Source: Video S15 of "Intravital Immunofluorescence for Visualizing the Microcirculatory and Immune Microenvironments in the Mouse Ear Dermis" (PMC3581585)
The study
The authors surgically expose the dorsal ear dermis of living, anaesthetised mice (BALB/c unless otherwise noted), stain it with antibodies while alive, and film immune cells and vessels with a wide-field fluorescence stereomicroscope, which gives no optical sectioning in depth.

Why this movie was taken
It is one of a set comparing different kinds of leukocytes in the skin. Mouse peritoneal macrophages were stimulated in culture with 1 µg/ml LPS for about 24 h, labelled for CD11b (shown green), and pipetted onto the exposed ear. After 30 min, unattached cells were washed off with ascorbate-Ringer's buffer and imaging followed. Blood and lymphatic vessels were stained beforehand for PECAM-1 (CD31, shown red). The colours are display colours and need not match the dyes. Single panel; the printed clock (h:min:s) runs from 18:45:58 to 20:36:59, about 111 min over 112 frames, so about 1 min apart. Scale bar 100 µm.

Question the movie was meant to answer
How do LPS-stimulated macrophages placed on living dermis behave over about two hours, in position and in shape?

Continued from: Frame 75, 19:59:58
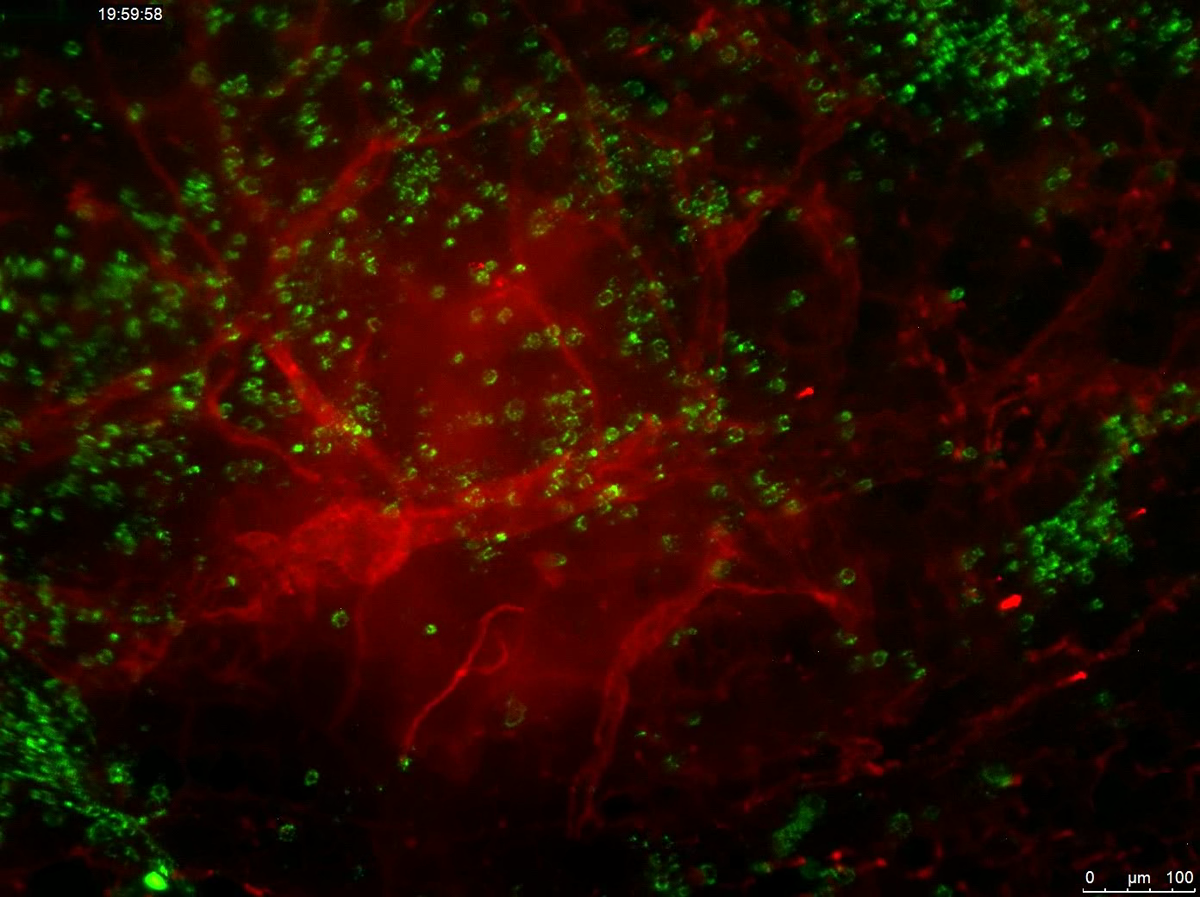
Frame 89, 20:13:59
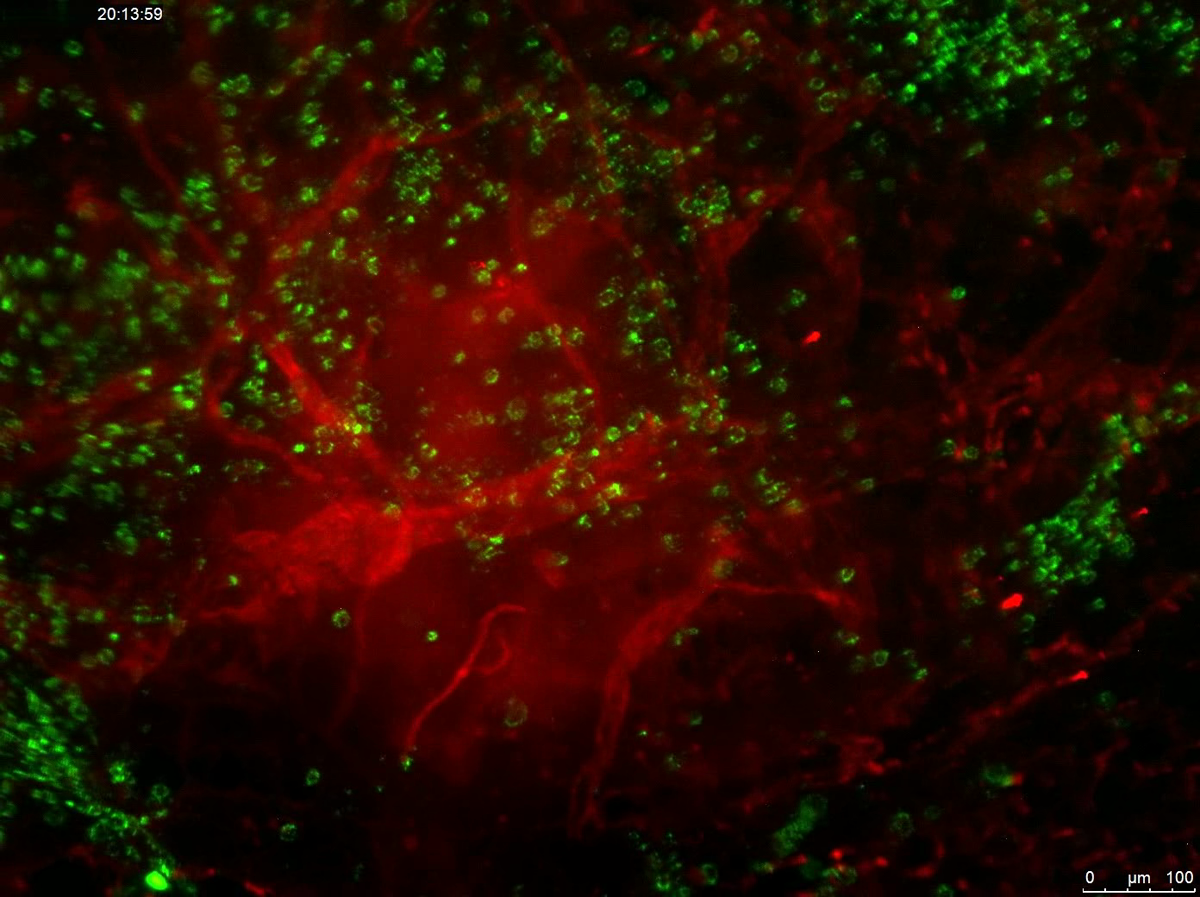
The probable host leukocyte has dropped out of its fast run, and for the first time a single macrophage near its route clearly moves. The leukocyte covers 5–7 µm/min at first, brushes against another macrophage, and sets off along a new line at 8–12 µm/min. It then sidesteps and finally creeps at only 2–4 µm/min, ending about 50 µm from its start after 14 minutes. Competition between protrusive fronts, local adhesion or tighter collagen could slow it. The slowing occurs about 35–45 µm from the nearest macrophage, so contact is unlikely to be its cause.

The moving macrophage is the one the leukocyte had overlapped earlier. Within about four minutes it reshapes and swings round on a path near 20 µm, ending about 12 µm from its old place, while the dimmer macrophage beside it and the vessels stay fixed. The leukocyte is then about 70 µm away and did not push it. Its round rim becomes an irregular cap. It may have released an adhesion and crawled, or come loose from the surface. Most other macrophages still hold their places and patchy rims at 88 minutes, although a small group where vessels branch has been shifting gradually.

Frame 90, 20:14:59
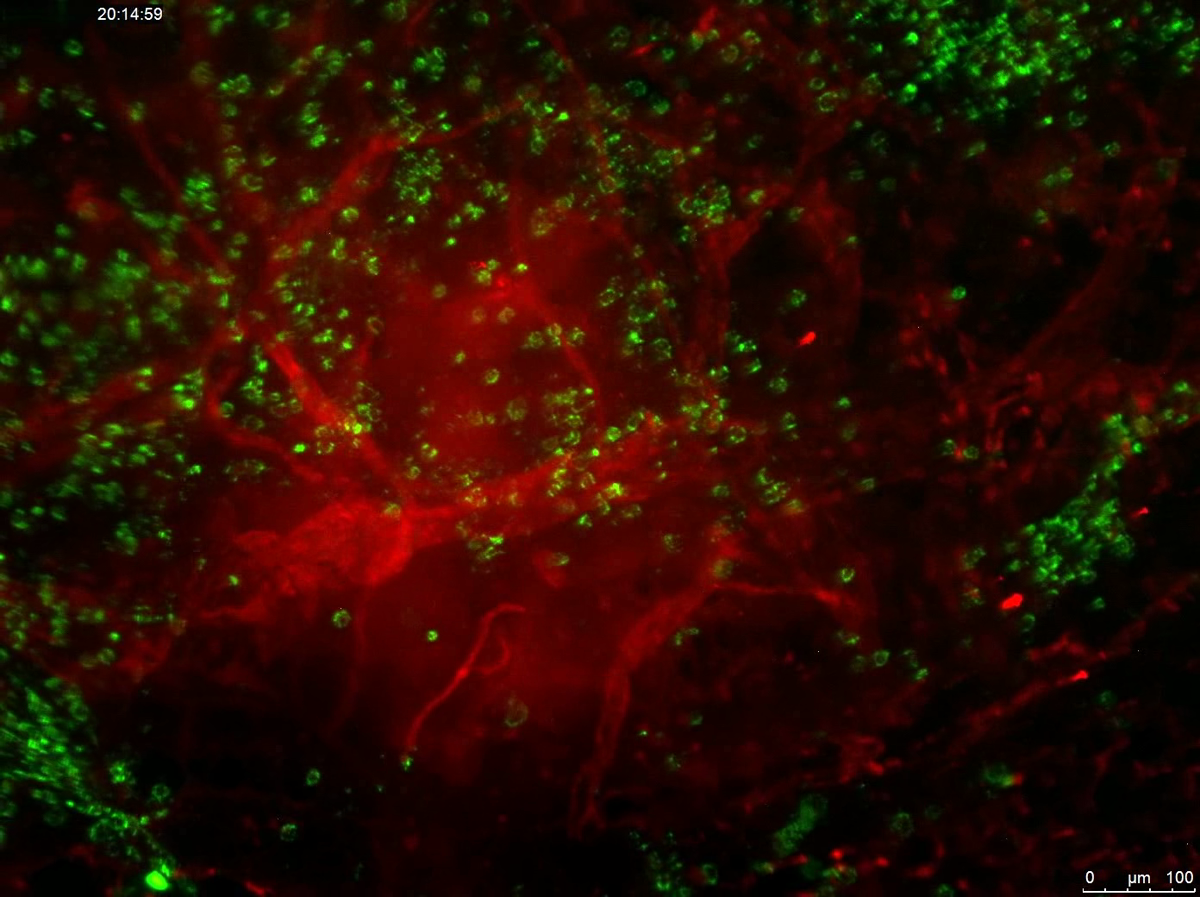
The probable host leukocyte continues its slow creep. Its PECAM-1-channel body advances only about 4–5 µm in this minute, well below the 10–20 µm/min of its earlier runs, and its long axis tilts slightly steeper. Single macrophages around it and the bright body by the dense cluster hold still, so this small step is probably the cell's own. A short, compact body making little headway fits an amoeboid cell whose protrusions are not yet consolidated into a dominant front. Local adhesion or tight matrix could slow it equally well, and one minute cannot show whether it is stopping or about to set off again.

The macrophages did not visibly change: at 89 minutes, those along the large vessel, between vessels and in clusters keep their spacing and round, patchy CD11b rims. The PECAM-1-stained vessels keep their calibre.

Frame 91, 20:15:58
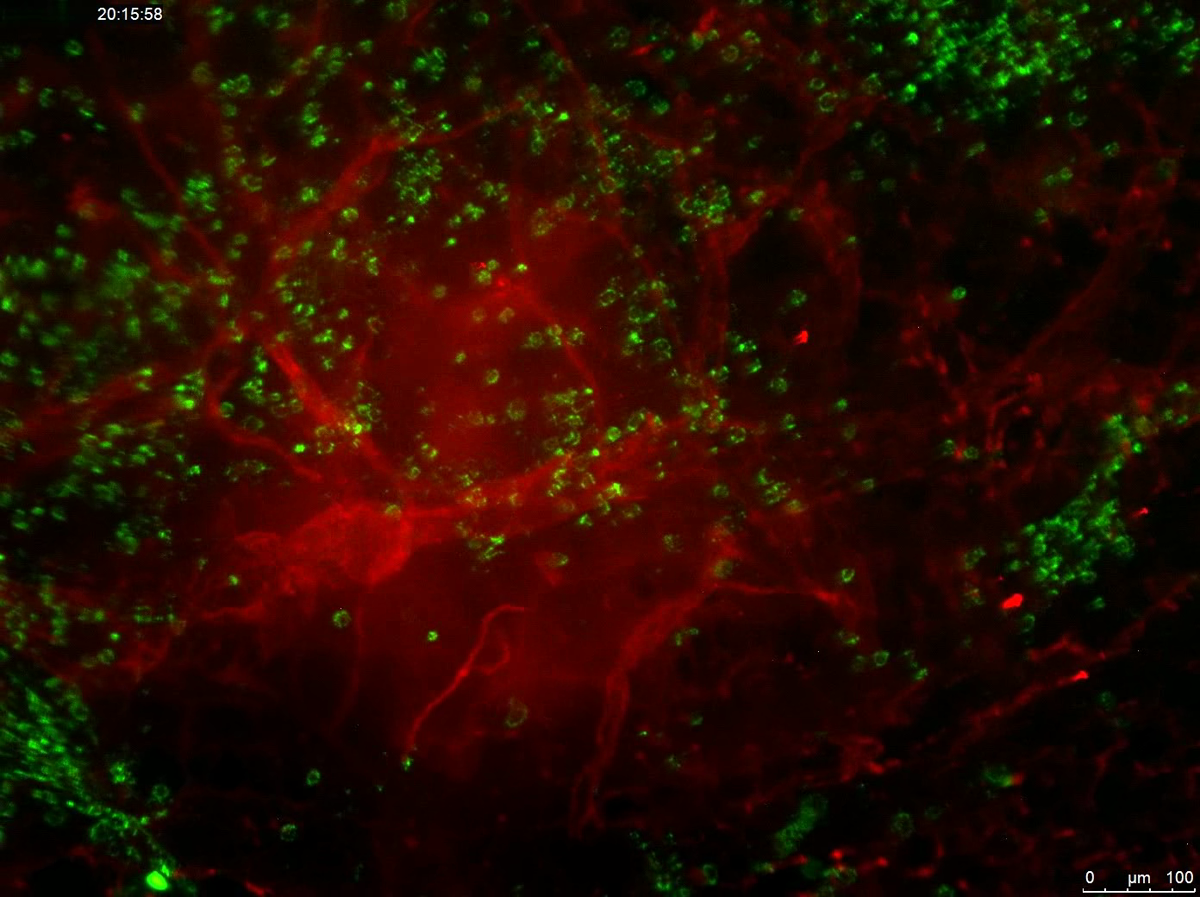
The probable host leukocyte is still making slow headway, now changing shape as much as position. Its PECAM-1-channel body shifts only about 5 µm, similar to the previous minute, but the smooth oval becomes a shorter, angular body with a small point on one side. An amoeboid cell that extends a new protrusion, or retracts an old one, without committing to a front would look like this. One image per minute cannot say which, so local probing remains likelier than full arrest. The bright body by the dense cluster and the nearby single macrophages hold still, so drift does not explain the step.

The macrophages remain anchored at 90 minutes, with the same spacing and round, patchy CD11b rims, including those over the large vessel. The PECAM-1-stained vessels keep their calibre; the slight change in haze around the bulbous segment is within focus and exposure variation, so it is not evidence of leak.

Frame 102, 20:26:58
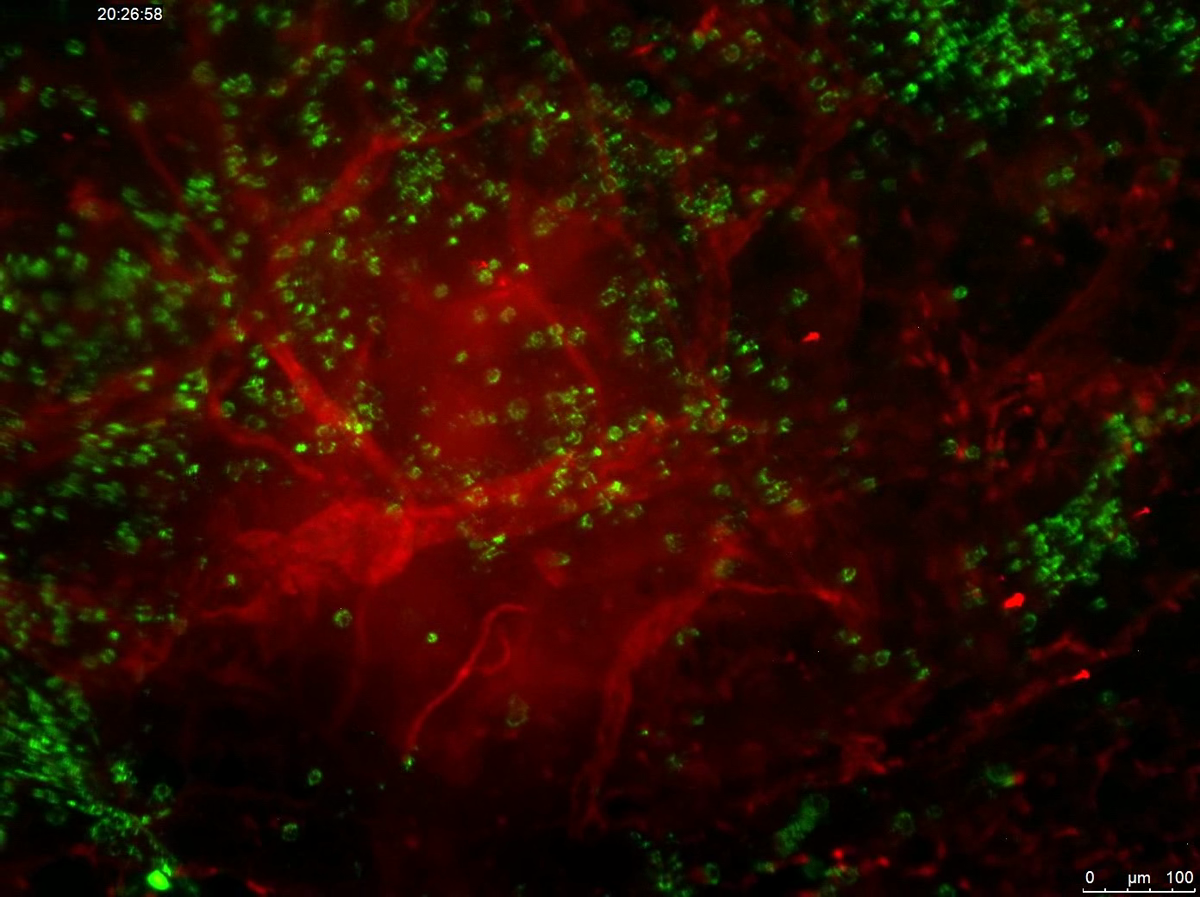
The probable host leukocyte has become confined. Its PECAM-1-channel body keeps moving and reshaping along a path near 40 µm, yet ends only about 7–8 µm from where it was 11 minutes ago. It first advances to within about 20 µm of a single macrophage, then turns aside, barely moves for several minutes while drawn out long and thin, and edges back along that axis. Such a loop supports local probing over full arrest: actin-driven protrusion probably continues, but no front stays dominant. Adhesion, a matrix pocket or loss of a guiding cue could each hold it; so could declining health from long illumination. It turns away from the macrophage without touching it, so contact is not what stops it.

Elsewhere a faint, speckled body appearing mainly in the CD11b channel, much smaller than the macrophages, creeps through the tissue at about 4–5 µm/min; it may be another host leukocyte. The macrophage that moved earlier briefly stretches to nearly twice as long as wide and rounds up again, so it is still active or loosely held. At 101 minutes nearly all others keep their spacing and patchy CD11b rims. The vessels keep their calibre, and the bright body by the dense cluster stays put.

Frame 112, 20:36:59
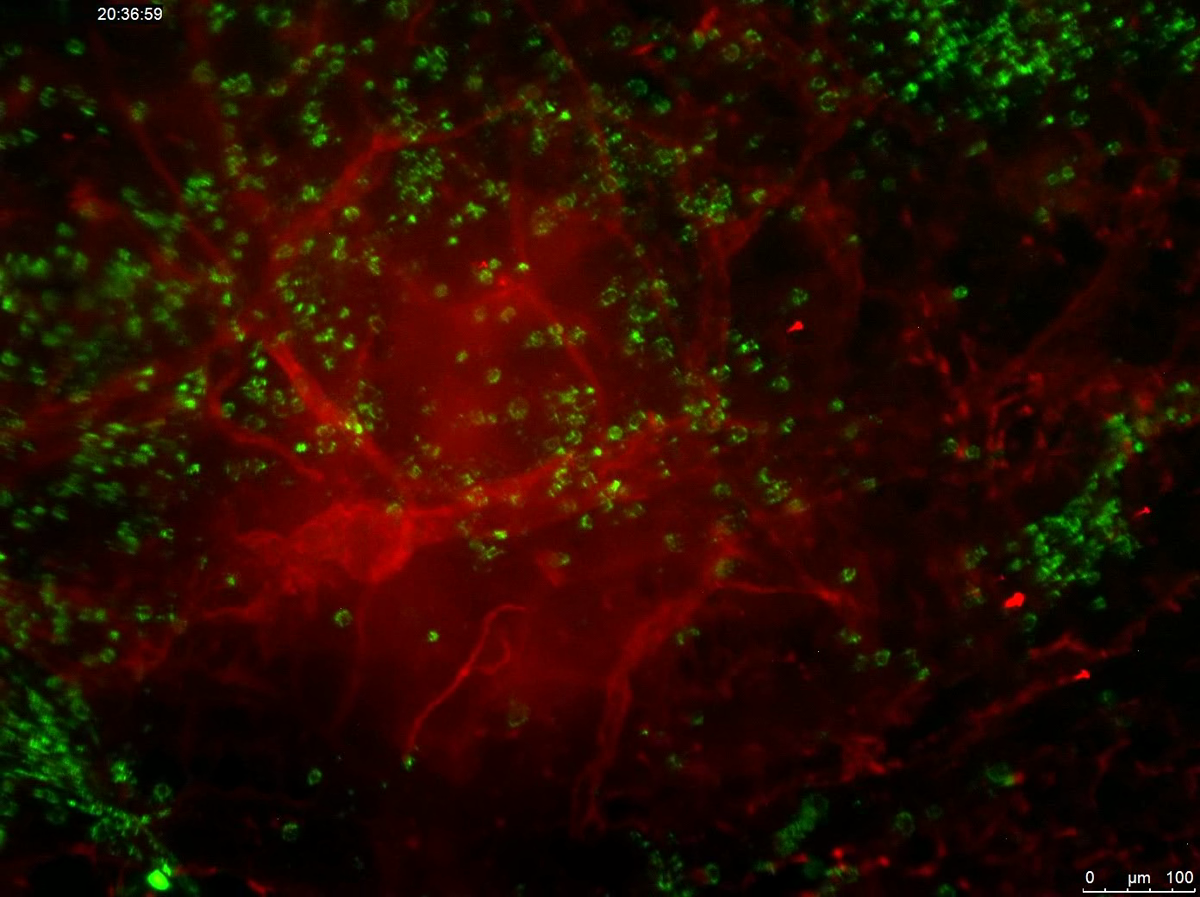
The probable host leukocyte is still confined, moving back to a place it visited about 16 minutes ago. Its PECAM-1-channel body first shifts a few micrometres one way and returns, then over about five minutes creeps some 19 µm along a fairly consistent line, at about 4 µm/min. For nearly half an hour it has stayed within an area about 25 µm across. A matrix pocket, local adhesion or declining health would fit that range, and so would local search without a guiding cue. It ends about 24 µm from a single macrophage, near its previous closest approach, without evidence of attraction. Its tapered, angular outline is no sign of polarity, since the stationary bright bodies look similarly drawn out.

Almost all macrophages finish the movie as they began. At 111 minutes, more than nine in ten of the CD11b-labelled spots that can be followed lie within 5 µm of their starting place relative to the vessels, without general spreading or polarisation. The experiment's answer is therefore attachment with little migration, in dermis that permits crawling. Strong integrin adhesion with little polarity is a plausible cause, but poor health or antibody interference remains possible, and without unstimulated cells LPS cannot be credited. The vessels keep their calibre.

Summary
LPS-stimulated macrophages laid on living dermis attached, and almost all stayed where they were. At 18:45:58 their CD11b label formed rounded, patchy rims, singly or in clusters, among PECAM-1-stained vessels. Over 111 minutes, of 370 labelled spots followed relative to those vessels, 92% ended within 5 µm of their start and only nine moved 10 µm or more. There was no general spreading or sustained leading edge. Stable integrin adhesion with little polarity would explain this: in other work, classically activated macrophages adhered strongly and migrated poorly in three-dimensional matrix (PMC6262406). But CD11b is itself an integrin subunit, so bound antibody might alter adhesion, and poor health is also possible.

The same dermis supported fast crawling. One PECAM-1-labelled body, probably a single host leukocyte, can be followed throughout. It emerged from the dense macrophage cluster by 18:53:58, circled out and back, covering about 115 µm net from 19:03:59 to 19:17:59, and probed locally until 19:28:58. It returned to the cluster by 19:33:59, then ran about 180 µm away by 19:47:58. It arched past single macrophages, slowed after 19:59:58, and from about 20:08 stayed within some 25 µm. Its whole path was close to 1 mm. The vessels showed no clear change in calibre.

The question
The macrophages mostly neither migrated nor changed shape. Comparing 18:45:58, 19:33:59 and 20:36:59 shows nearly the same arrangement and rounded rims. Among about 320 well-separated spots, eight became clearly more compact and ten broader, so there was no net spreading. The exceptions are a few cells that condensed, one that moved abruptly late on, and a small group where vessels branch that shifted gradually by up to about 15 µm.

The movie answers the descriptive question clearly for position and only partly for shape: thin, CD11b-poor lamellipodia would be missed, as would movement in depth, and individuals in dense clusters cannot be followed reliably. It does not explain the immobility or show that LPS caused it, since there are no unstimulated cells or viability marker.

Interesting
1. The leukocyte alternated runs and local probing, suggesting search without a steady cue, and touched several macrophages without stopping for long. I am confident of the movement, but not of its identity. Neutrophils carry PECAM-1 at the rear while crawling (PMC10431918), which fits. Ly6G and CCR2 reporters with collagen imaging would test cell type and matrix guidance. Its elongation is weak evidence of polarity, because stationary bright bodies are drawn out along nearly the same axis, probably by the optics.

2. A few macrophages shrank from rings to compact bright spots: one beside a vessel between 18:53:58 and 19:02:58, and an isolated one beside the looped vessel mainly between 19:33:59 and 19:54. The second kept its total CD11b signal while its peak rose and then drifted about 10 µm. Label capping, contraction or death could explain this. I am confident of the change but not of its cause; annexin V, a membrane dye and Fab fragments would separate the explanations.

3. One single macrophage near the leukocyte's route reshaped and moved about 12 µm between 20:09:59 and 20:13:59, with its neighbour and the vessels fixed and the leukocyte about 70 µm away. It was not pushed by that cell; it may have crawled or come loose. I am confident of the movement. Three-dimensional tracking with an actin reporter would show whether it was active.

